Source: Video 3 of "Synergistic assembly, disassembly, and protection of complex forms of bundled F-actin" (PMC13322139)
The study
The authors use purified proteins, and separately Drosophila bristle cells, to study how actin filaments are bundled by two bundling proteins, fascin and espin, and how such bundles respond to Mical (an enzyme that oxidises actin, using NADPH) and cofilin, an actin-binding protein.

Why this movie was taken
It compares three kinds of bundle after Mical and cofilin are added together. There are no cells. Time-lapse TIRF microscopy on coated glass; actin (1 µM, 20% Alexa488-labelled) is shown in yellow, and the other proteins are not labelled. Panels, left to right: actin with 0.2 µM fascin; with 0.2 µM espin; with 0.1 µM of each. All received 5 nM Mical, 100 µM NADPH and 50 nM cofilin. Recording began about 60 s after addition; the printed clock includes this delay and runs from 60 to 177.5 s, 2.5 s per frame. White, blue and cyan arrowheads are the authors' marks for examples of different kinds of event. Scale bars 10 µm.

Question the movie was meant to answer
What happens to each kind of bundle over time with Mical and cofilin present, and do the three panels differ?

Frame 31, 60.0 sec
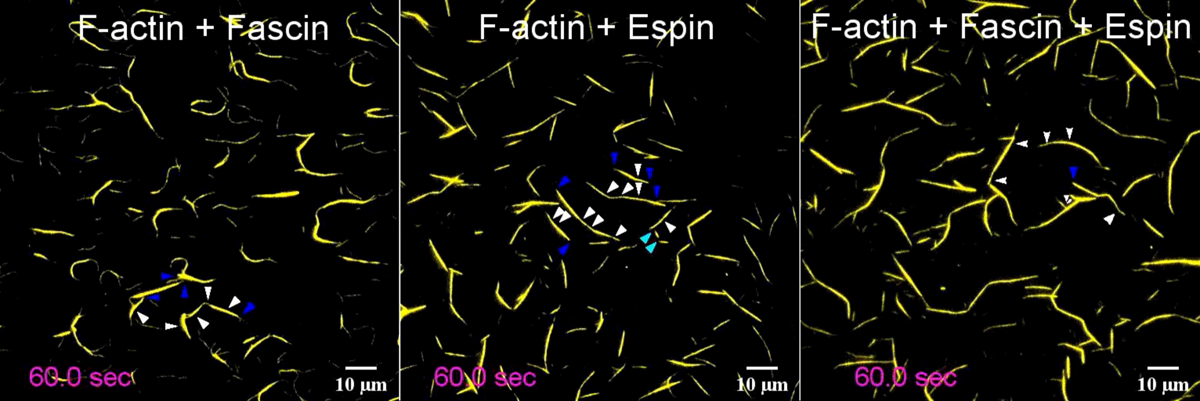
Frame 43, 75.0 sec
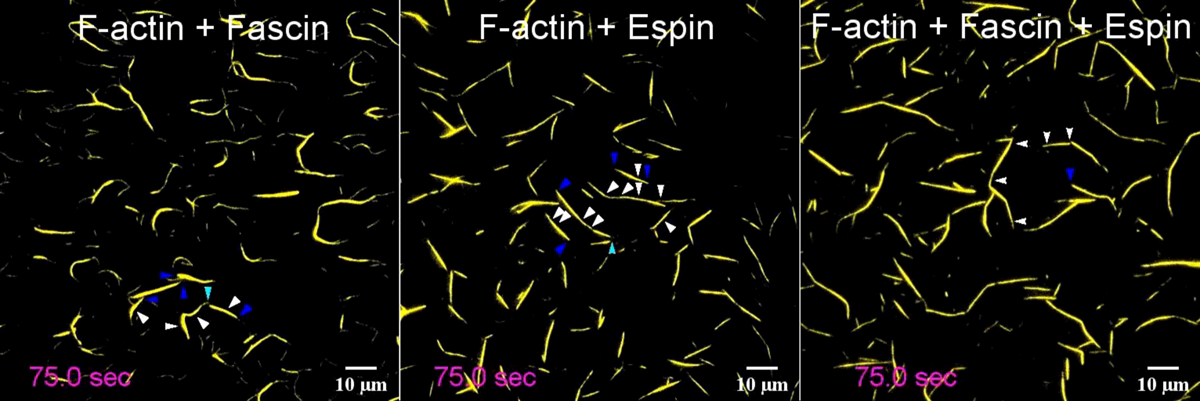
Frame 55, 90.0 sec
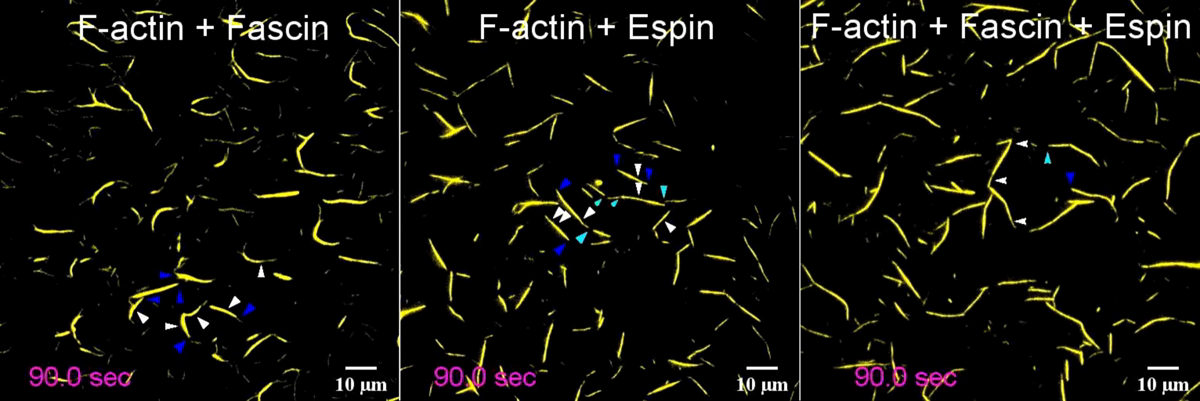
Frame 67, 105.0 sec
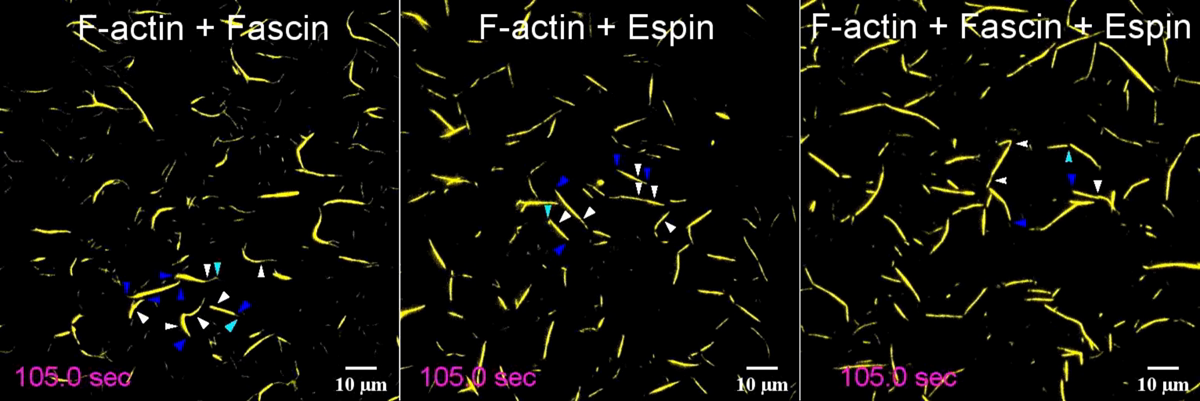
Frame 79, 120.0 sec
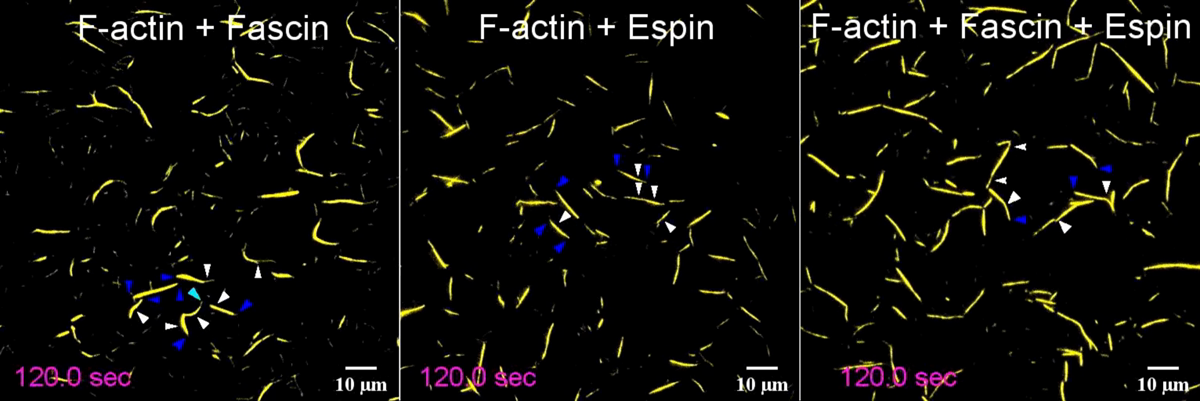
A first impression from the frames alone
Mical and cofilin together remove far more espin-bundled actin than their separate effects predict, whereas fascin bundles show little such synergy. Measured in this movie: about 27% of espin bundle length remains at 177.5 s, against 57% with fascin. In the paper's single-protein recordings (from my notes, other fields), espin keeps about 97% with Mical alone and 88% with cofilin alone. Independent action would leave about 85%. For fascin, 77% and 81% predict about 62%, close to the 57% seen. Oxidised actin is known to be easier for cofilin to sever. Inference: espin bundles resist each protein alone but not the combination, perhaps because espin is displaced from oxidised or cofilin-bound filaments more readily than fascin. The synergy would then depend on the crosslinker, not only on actin.

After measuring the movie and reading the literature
Mical plus cofilin dissolve espin bundles fastest
In one film per condition, Mical and cofilin together removed far more espin-bundled actin than their separate effects predict, but the authors already report this cooperation and measure it about as strongly for fascin bundles, so most of the apparent espin-specific difference probably comes from comparing single fields.

No replicate or untreated field exists in these movies, so the test this claim most needs cannot be run. Each condition is one field.

Within those fields the observation holds. With Mical and cofilin together, the espin field keeps 27% of its bundle length from 60 to 177.5 s, fascin 53% and co-bundles 54%. Espin loss is even across the field, stable across thresholds and specific to bundles: bright pieces last while dim ones break and vanish. With one protein, espin keeps 96% (Mical) and 94% (cofilin), fascin 80% and 83%. The excess over independent action is about 12-fold in log loss for espin and 1.5-fold for fascin by length, or 5.5 and 1.0 by intensity. Fitting the whole single-protein movies gives 5.9 and 1.3, or 3.5 and 1.0. Espin is always higher, but the size depends on the measure.

The paper already reports the espin synergy. Its direct test, Figure S4E, plots rates against the sum of single effects in three experiments. By my reading, the combination exceeds that sum 2.1-, 3- and 10-fold for fascin (shortening, thinning, severing) and 1.9-, 2.4- and 9-fold for espin. Light scattering gives 2.1 and 2.4; pyrene, if anything, favours fascin. "Little synergy" with fascin is therefore contradicted.

Nor do espin bundles generally resist each protein alone: in the paper's averages they shorten, thin and pellet less than fascin bundles under Mical, and are more affected by cofilin. The Video 1 espin field, at 96% of its intensity, lies well above the average of about 83% at that time. Much espin actin had also gone before recording began.

One result goes against my reading. Early in Figure S3B, espin under Mical alone is slightly above fascin, about 0.83 against 0.79, whereas with both proteins it is below, about 0.40 against 0.53. Combined over Mical-alone loss is then about 4.9 for espin and 2.7 for fascin. Averages shrink the movies' contrast without erasing it, so I keep a 13% chance of a real difference.

Why it might differ is untested, since espin is not labelled. The authors report unchanged espin affinity for oxidised actin and unchanged binding with cofilin, although oxidised actin is bundled somewhat less well by espin and one espin-binding point dips with cofilin.

I conclude that the espin loss is seen, espin synergy is published, and a crosslinker-specific synergy is unproven and probably mostly a single-field effect.

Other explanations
1. Stronger synergy with espin than fascin. For: all movie estimates, and the early part of S3B against S4D. Against: S4E rate ratios equal or higher for fascin, light scattering nearly equal; pyrene in S4A gives fascin about 1.45x, espin about 1.25x of the sum (my reading). About 15%.
2. Easier displacement of espin, as its cause. For: oxidised actin is pelleted about 66 to 31% with espin, 82 to 48% with fascin; the espin/actin point dips about 0.35 to 0.23 with cofilin, fascin does not (my reading). Against: authors report equal affinity for oxidised actin (Kapp 2.5 vs 2.3 uM) and unaltered binding with cofilin. Espin is unlabelled, so untested here. About 5%, within rival 1.
3. Bleaching or focus loss. Against: bundle-specific loss, even quadrants, breaks. No untreated field exists to exclude it fully. Under 5%.
4. Thinner starting espin bundles. Against: at equal displayed brightness espin loses more; clipping limits this. About 5%.

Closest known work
Nearest opened: the source paper PMC13322139, which already reports the synergy for espin and plots it for fascin; left as new is only a possible difference in its size. PMC10949937 (passages opened): fascin bundling slows cofilin cluster initiation, more in larger bundles; same protection, but the passages found contain no Mical or espin test. PMC5736627 (abstract only): oxidised actin disassembles very fast; no bundlers in the abstract. Grintsevich 2016 and Rajan 2023c, cited by the source for synergy on unbundled and fascin-bundled actin, were not returned by searches and not opened.

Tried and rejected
First segmentation masked bright bundles as arrowheads in Video 3; redone. First bootstrap used tiles with gaps, leaving out about a fifth of each field, so its totals (for example cofilin-espin 0.88, ratio 8.9) are replaced by a check with full tiling. Its quadrant and brightness checks do not use the gapped tiles. My earlier claim that the Video 1 espin field merely reverses the paper's ranking was too strong: S3B shows the averaged curves also start with espin slightly slower. Bleaching, drift and threshold were tested and do not explain the espin loss in Video 3.

